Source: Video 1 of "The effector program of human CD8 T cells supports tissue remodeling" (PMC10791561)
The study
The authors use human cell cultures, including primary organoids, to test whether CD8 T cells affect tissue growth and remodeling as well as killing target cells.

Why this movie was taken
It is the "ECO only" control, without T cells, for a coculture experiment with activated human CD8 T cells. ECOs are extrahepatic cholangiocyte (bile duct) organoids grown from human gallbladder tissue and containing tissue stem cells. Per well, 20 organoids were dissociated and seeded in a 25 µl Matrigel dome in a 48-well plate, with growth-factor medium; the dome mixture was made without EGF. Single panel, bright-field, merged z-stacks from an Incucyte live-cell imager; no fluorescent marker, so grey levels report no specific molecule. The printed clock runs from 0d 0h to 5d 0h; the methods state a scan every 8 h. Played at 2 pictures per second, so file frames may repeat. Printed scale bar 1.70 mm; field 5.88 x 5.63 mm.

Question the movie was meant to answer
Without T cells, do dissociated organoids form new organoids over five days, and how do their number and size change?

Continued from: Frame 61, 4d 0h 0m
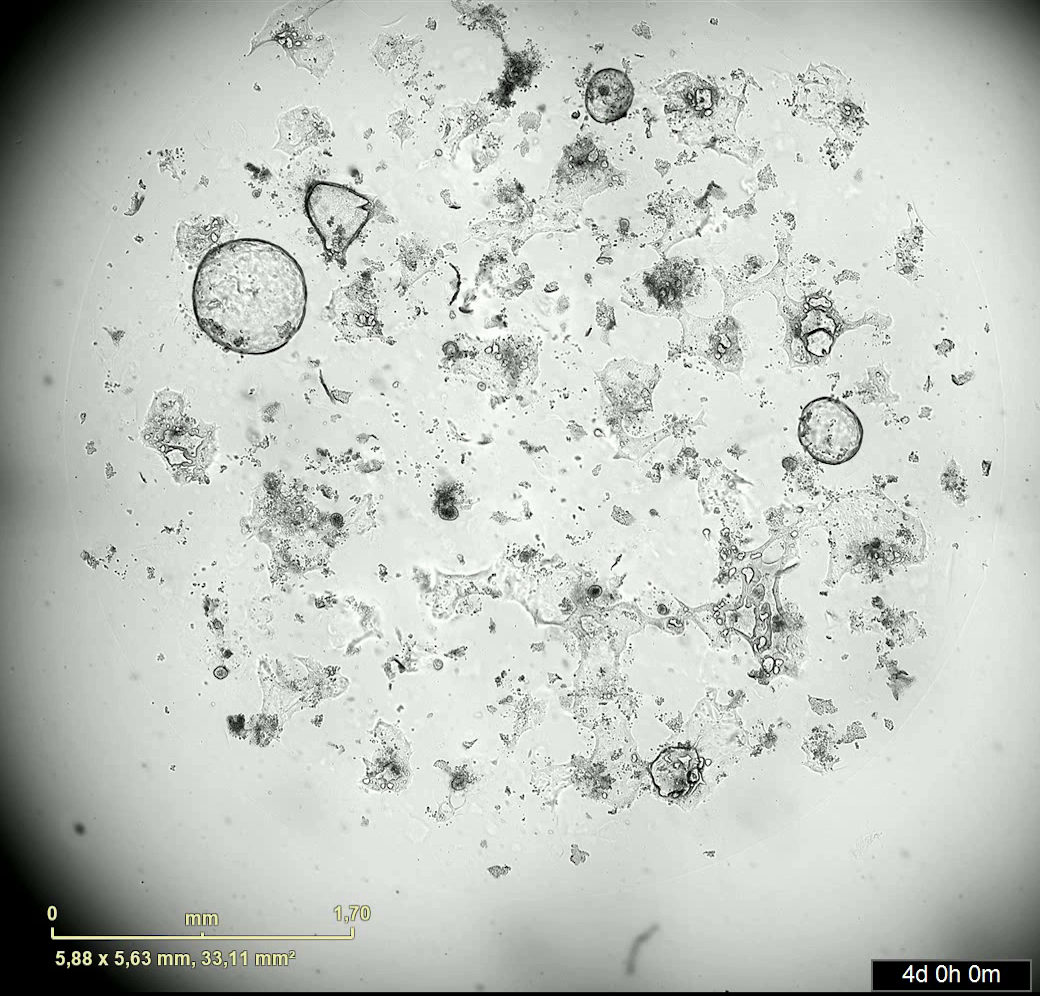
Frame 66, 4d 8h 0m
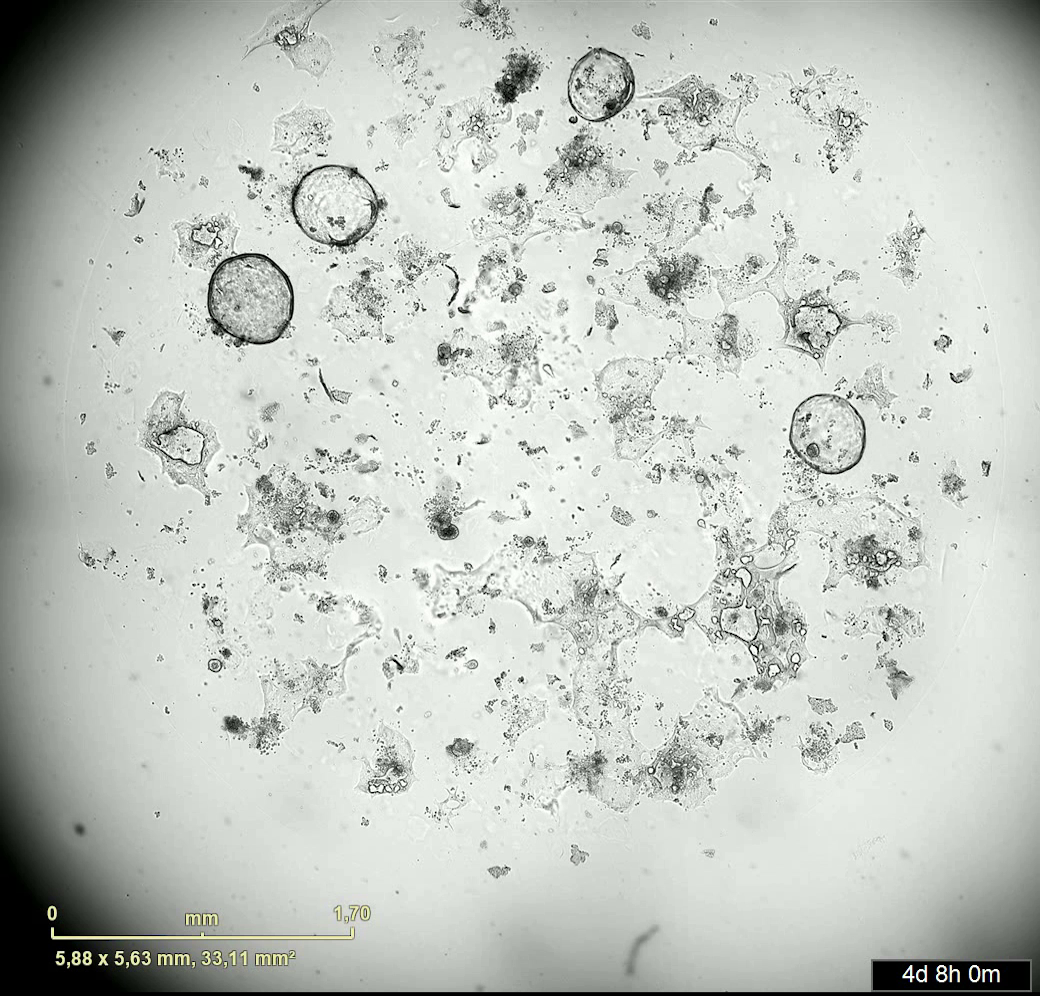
The cholangiocyte cysts are still gaining and losing fluid independently, and the triangular neighbour is now clearly sealed. It rounds into a thin-walled sphere about 465 µm wide, with a dark kink where the notch was and clumped, probably shed cells inside. Rising fluid pressure has probably pushed out most of its folded wall, so crumpling did not destroy this epithelium.

Beside it, the largest cyst drops from about 645 to 490 µm, losing over half its volume. It stays round but has a thicker, darker rim, consistent with recoil of overstretched cells after a leak or net reabsorption; scans 8 h apart cannot separate a sudden escape from a slow loss. Meanwhile the upper-margin cyst reaches about 395 µm, more than doubling its volume, and the opposite flank cyst regains about 430 µm.

Smaller lumens also diverge. The lower-margin ring collapses into granular clumps, whereas the clump below the largest cyst and the stacked chambers above the opposite flank cyst now each show one broad, angular lumen. Adjoining chambers may have merged there. The surrounding spread sheets largely persist.

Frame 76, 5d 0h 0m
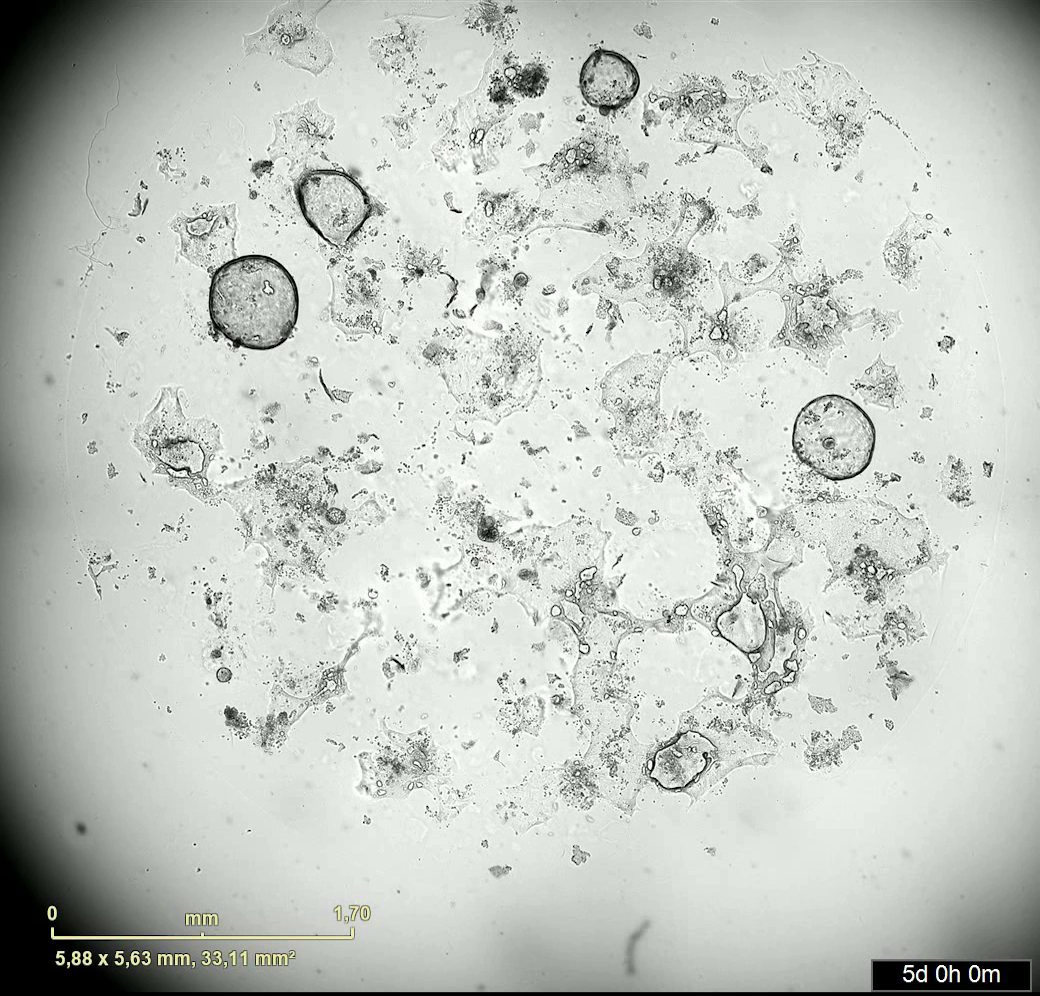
Cholangiocytes end the five days still able to rebuild lumens, but regrowth remains concentrated in a few cysts that keep losing and regaining fluid. The neighbour of the largest cyst contracts from about 465 to 380 µm by 112 h, with a doubled rim suggesting infolded wall, then partly refills into a teardrop about 440 µm long. The largest cyst recovers slowly to about 515 µm. The opposite flank cyst reaches roughly 490 µm, then eases to 470, while the upper-margin cyst loses about 40% of its volume.

A lower-margin clump, probably the collapsed ring, reopens as a wrinkled chamber nearly 400 µm across, another sign that deflation need not kill the epithelium. The multi-lumened clump's main chamber widens from about 200 to 300 µm, whereas the stacked chambers largely close.

Central sheets become broader and better defined, and by 120 h the sheet around the clump below the largest cyst meets the large spread patch beneath it, probably through migration. Without T cells, then, epithelium does rebuild, but organoid size reflects fluid balance as well as growth, and most fragments never form stable cysts.

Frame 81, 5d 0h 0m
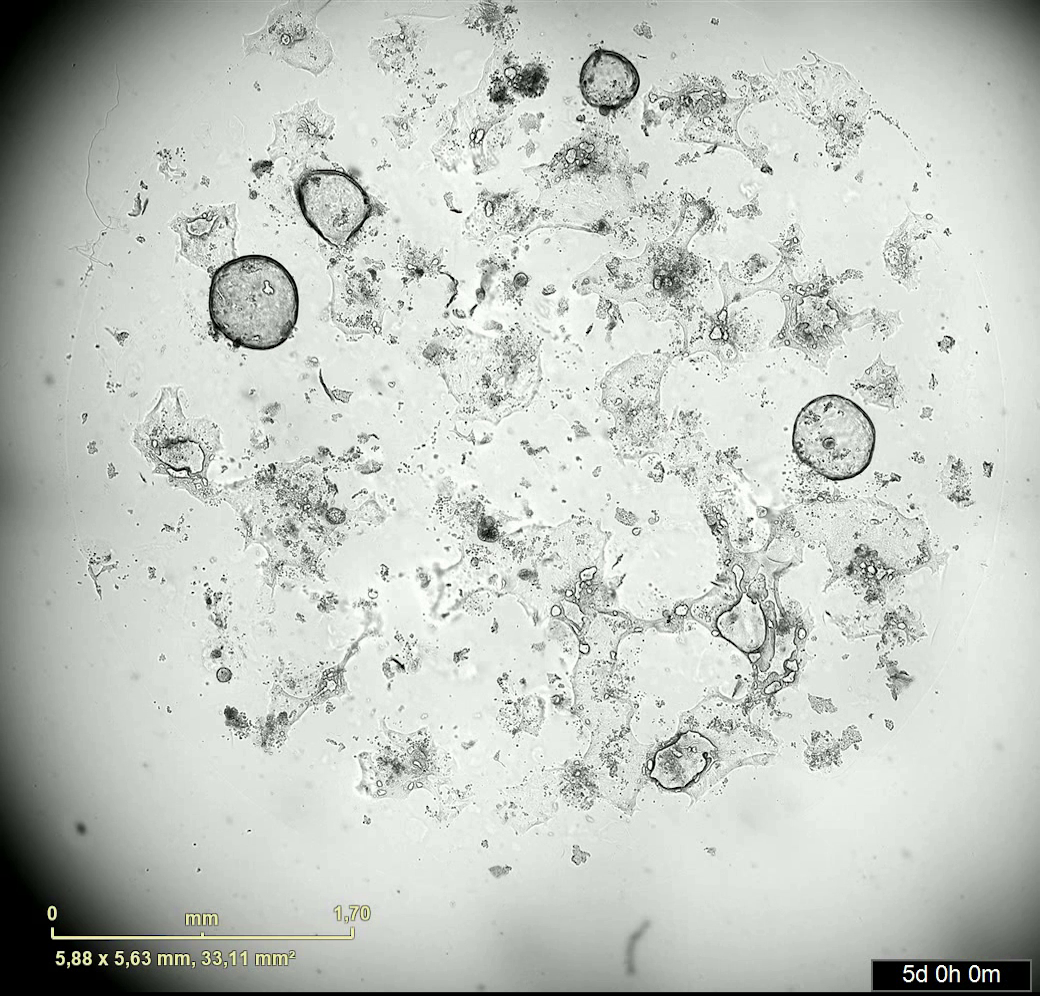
The cholangiocyte culture has not changed, because the clock still reads 5d 0h and this is the same scan shown again. The largest cyst stays near 515 µm, the opposite flank cyst near 470 µm, and the spread sheets and small chambers keep the same outlines. No culture time has passed, so this stillness does not show that the cysts have reached a steady size or stopped leaking. Given how much they changed between earlier 8 h scans, this endpoint is best read as one moment in continuing cycles of filling and deflation. A T-cell comparison based only on final cyst diameter could therefore mistake a recent leak for poor growth.

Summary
Gallbladder cholangiocytes probably build cysts by resealing into a closed epithelium and secreting ions inward, so that water follows and stretches the wall. At 0 h, a few hundred fragments lay in the Matrigel, mostly flat, ragged sheets with some small rings. By 8–16 h, some had rounded into rings around 100 µm or less, while most sheets stayed inert and some broke into loose granules, probably dying cells. From 24 h, a minority inflated, faster than division could explain. Fluid was then repeatedly lost: the largest cyst reached about 520 µm at 64 h, 405 at 88 h, 645 at 96 h and 490 at 104 h. Other cysts changed out of step, which points to each cyst's own balance of secretion, absorption and leakage. From 32–40 h, other clumps spread into thin sheets with small chambers; one of them arose from a cyst that had crumpled. By 80 h a strand linked two of these clumps, and more patches met by 120 h. At 120 h, a few large cysts stood among broad sheets, with no T cells present.

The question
Partly answered. Dissociated organoids do form new cysts without T cells. None reaches 200 µm at 0 h; three cysts exceed it at 2d 0h; at 5d 0h there are four smooth-walled cysts of about 340–515 µm and two wrinkled chambers of about 300–400 µm. Large cysts therefore increase in number and size, but neither rises steadily, as the 3d 8h, 4d 8h and 5d 0h frames show. Separate pieces fall to roughly half as fragments break up or join, while the area covered by epithelium and loose cells grows by about a third. Size reflects trapped fluid as well as tissue, so growth by cell division is not shown. Some cysts may descend from intact small ones, and one well gives no measure of variation.

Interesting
1. Crumpled cysts refill. The largest cyst's neighbour collapsed at 80 h yet was a 465 µm sphere at 104 h, so its epithelium probably survived and resealed. Cholangiocarcinoma organoids also inflate, collapse and re-expand (PMC7903752), but gallbladder epithelium can also absorb salt and water (PMC9171199), so shrinkage need not be rupture. In the paper's T-cell coculture movie a large cyst also shrinks and regrows around 4d 0h, so such swings are not peculiar to the control. I am confident of the refilling, less of the mechanism. Imaging every few minutes with a luminal dye would catch leaks; forskolin and inhibitors of CFTR or NHE3 would test secretion and absorption.

2. Identical medium supports two architectures, closed cysts and spreading sheets, and the paper's other ECO-only movie shows both as well. Sheets may arise where cells reach plastic or softened gel, or from a different cell state. The split is clear; its cause is a guess. Confocal depth, suspended gels, and polarity and stem-cell markers would separate these.

3. Fine lines appear in the gel near the dome margin, beside a granular clump from 3d 0h to 3d 16h and beside spreading sheet at 4d 8h and 5d 0h. They come and go between scans, and part of the dome's edge grows fainter late. They could be wrinkles from cell traction, although gel ageing or detachment is possible; my confidence is low. Embedded beads with and without blebbistatin, alongside a cell-free dome, would test this.

